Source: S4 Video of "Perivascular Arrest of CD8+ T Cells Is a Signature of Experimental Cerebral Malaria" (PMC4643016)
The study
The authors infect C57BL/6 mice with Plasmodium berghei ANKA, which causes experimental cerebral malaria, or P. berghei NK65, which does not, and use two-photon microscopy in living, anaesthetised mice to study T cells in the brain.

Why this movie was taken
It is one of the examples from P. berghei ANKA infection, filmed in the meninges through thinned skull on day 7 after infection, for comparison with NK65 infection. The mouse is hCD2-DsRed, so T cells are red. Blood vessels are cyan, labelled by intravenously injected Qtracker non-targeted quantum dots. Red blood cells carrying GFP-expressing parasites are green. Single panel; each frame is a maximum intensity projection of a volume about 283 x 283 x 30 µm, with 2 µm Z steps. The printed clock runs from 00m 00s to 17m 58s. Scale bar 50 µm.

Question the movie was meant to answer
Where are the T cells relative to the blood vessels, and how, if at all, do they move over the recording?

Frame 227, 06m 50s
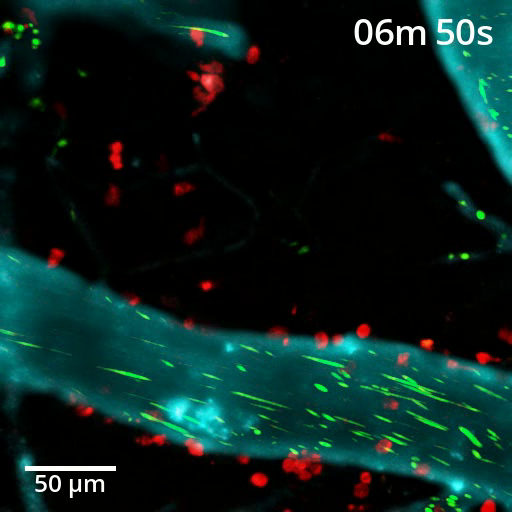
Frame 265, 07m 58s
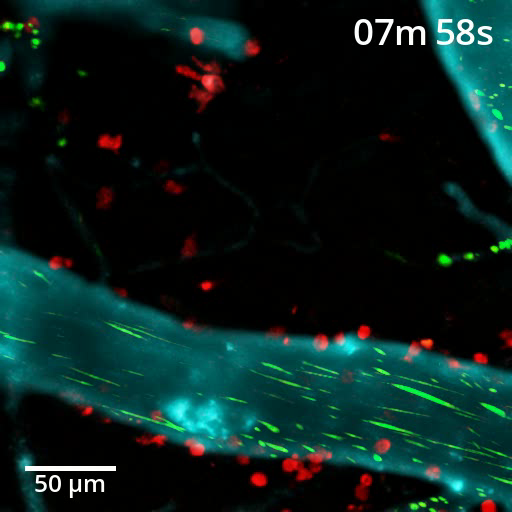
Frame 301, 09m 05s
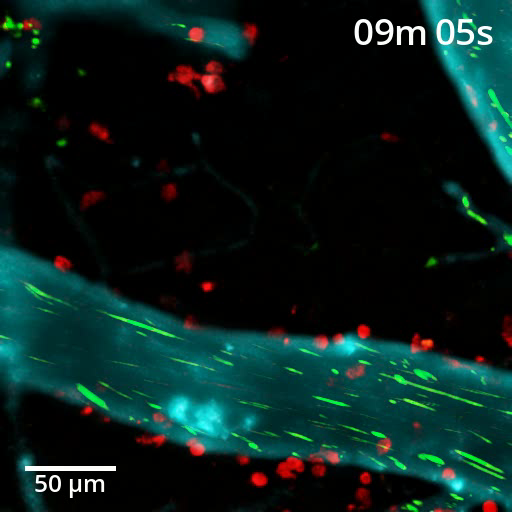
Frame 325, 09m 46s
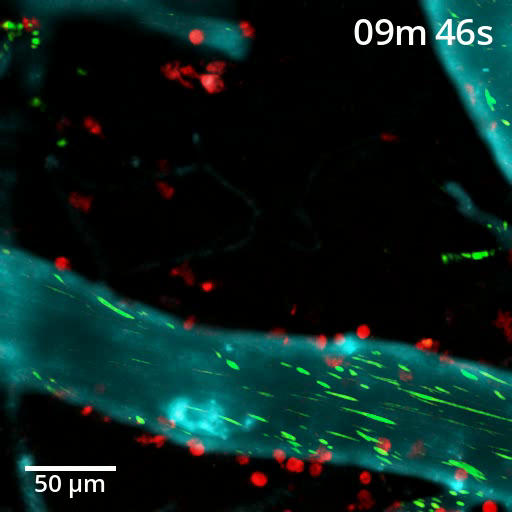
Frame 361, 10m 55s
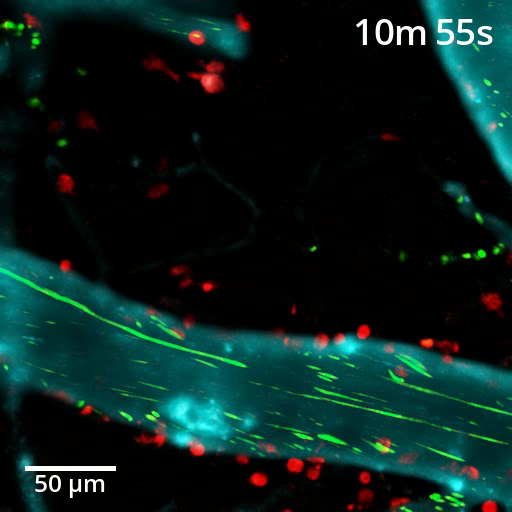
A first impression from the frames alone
Candidate T cell extravasation seen as an ordered sequence lasting about three and a half minutes. Seen: a T cell lies over the lumen (06m 36s to 07m 04s), reaches the edge (07m 31s), and becomes wedge-shaped with a point projecting outward (08m 38s to 09m 05s). It slips past its anchored neighbour, is wholly outside by about 10m 13s, spreads, then rounds and creeps away along the outer edge (12m 16s). Established: a leading protrusion followed by the body is typical of diapedesis. Inference: this could be one complete exit, which would be notable in a setting where arrest is the commonest behaviour; depth projection leaves outer-surface crawling open.

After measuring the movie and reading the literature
T cell crosses vessel outline; exit not shown
One T cell does move from over a brain blood vessel to just outside its edge, but the flattened image cannot show that it came out of the blood, and another cell in the same movie crosses the same edge the other way.

Whether this T cell left the blood cannot be decided here: the needed test, a Z reslice across the wall, is impossible on a projection. What can be tested is whether the picture demands an exit. It does not.

The movement is real, in one cell of one. After reducing the file to 80 true volumes and masking the orange neighbour, the cell's centre goes from 8.8 um inside the vessel outline (f222) to the outline (f289) and then 4-6 um outside (f342-f372). Signal outside rises from 4% to 100% in about 150 s. The outward point at f289-304 is real. Passing the neighbour, signal shifts from its left to its right, with a dip in the total, so one cell is likely but not certain.

The cell's history is longer than reported. It can be followed, with a dim stretch bridged by inference, from the same wall further left at about f49, 12 um inward and back. Cells over this vessel dim with distance from the edge, as wall-hugging cells would; this fits either face of the wall. At the wall line the cell is mostly 7-9 um wide, with no neck.

The strongest evidence against the exit reading is a mirror event. On the same wall a T cell starting 9.6 um outside lies inside the outline by f57, about 96 s later. Few would call that re-entry into flowing blood. Of 13 flagged crossings inspected in the main movie, S5 and S6, three inward and two outward were readable and the rest ambiguous or wrong. So crossing a projected outline is not evidence of crossing the wall.

Results against my reading: the candidate was never seen outside from f49 to f252; a point led its body; the mirror cell has a mild waist at the edge, so widths do not discriminate; the mirror cell then meets another cell; and the cyan and streak measures lean luminal in part, though both are confounded.

I put outer-surface crawling at about 65%, exit at about 28%, a two-cell swap at about 7%. The paper reports no exit, ignores cells inside a 3D vessel mask, puts 70.5% of T cells outside vessels and offers diapedesis only in a model. PMC5131904 already reports CD8 T cells crawling on both vessel surfaces in this disease; PMC5387098 describes protrusion-then-body diapedesis judged in 3D in another disease. As crawling, nothing here is new; as an exit, one timed event would be.

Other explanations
1. One complete exit (diapedesis), about 28%. For: inside the outline over 5 min, then outward point, then body, then 100% outside in about 150 s. Against: no constriction at the wall in projection, the mirror event, inward crossings elsewhere, no depth.
2. Two different cells, one stopping and a dimmer one emerging from behind the orange neighbour, about 7%. For: 90th-percentile brightness drops 206 to 98 at f319-f327 and total red dips 25 to 18. Against: left signal falls as right rises, and total recovers to 23.
3. Drift or blended frames: rejected (drift at most 0.1 px; steps in separate volumes).
Inconclusive: cyan at the cell relative to its ring was -5 to +10 at f139-f409 and -8 to -17 at f49-f124 beside the bright cyan spot; the early deficit could favour a luminal cell but is confounded by that spot. pRBC streaks overlapped the cell 2.3% against 6.4% expected, which would favour a luminal cell, but streak pixels were removed when locating it.

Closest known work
Nearest: PMC5131904 (passages opened): PbA-specific CD8 T cells arrested on or slowly crawling along luminal and extravascular surfaces of cerebral vessels, separated by a 3D mask. Same disease and technique; covers the behaviour preferred here. The passages read raise extravasation as a possibility and follow no single exit.
PMC5387098 (passages opened): EAE spinal cord two-photon; diapedesis begins with a protrusion outside the labelled lumen and ends with the whole body outside, judged in 3D. Same sequence, different disease, with depth.
PMC4643016 (source, opened): perivascular location, no passage shown.
PMC4102563 (passages opened): no monocyte extravasation in ECM; different cell.
PMC9715433 (abstract only): T cells crawl in a perivascular channel in lymph node venules.
Left as new if it were an exit: one timed passage in ECM. As crawling: nothing.

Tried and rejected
Cyan deficit and streak avoidance as lumen tests: confounded. Neck at the wall as a test: weakened, because the mirror cell has a mild waist and the candidate none. Strict crossing counts (main 1/1, S5 2/0, S6 2/2, S7 0/1, out/in) and relaxed counts (15/12): contain linking errors, and neither run lists the candidate, so they are not rates and no ANKA against NK65 comparison is made. 13 relaxed flags (later S6, all S7) were not viewed. S1-S3 and S8-S11 videos were not opened.

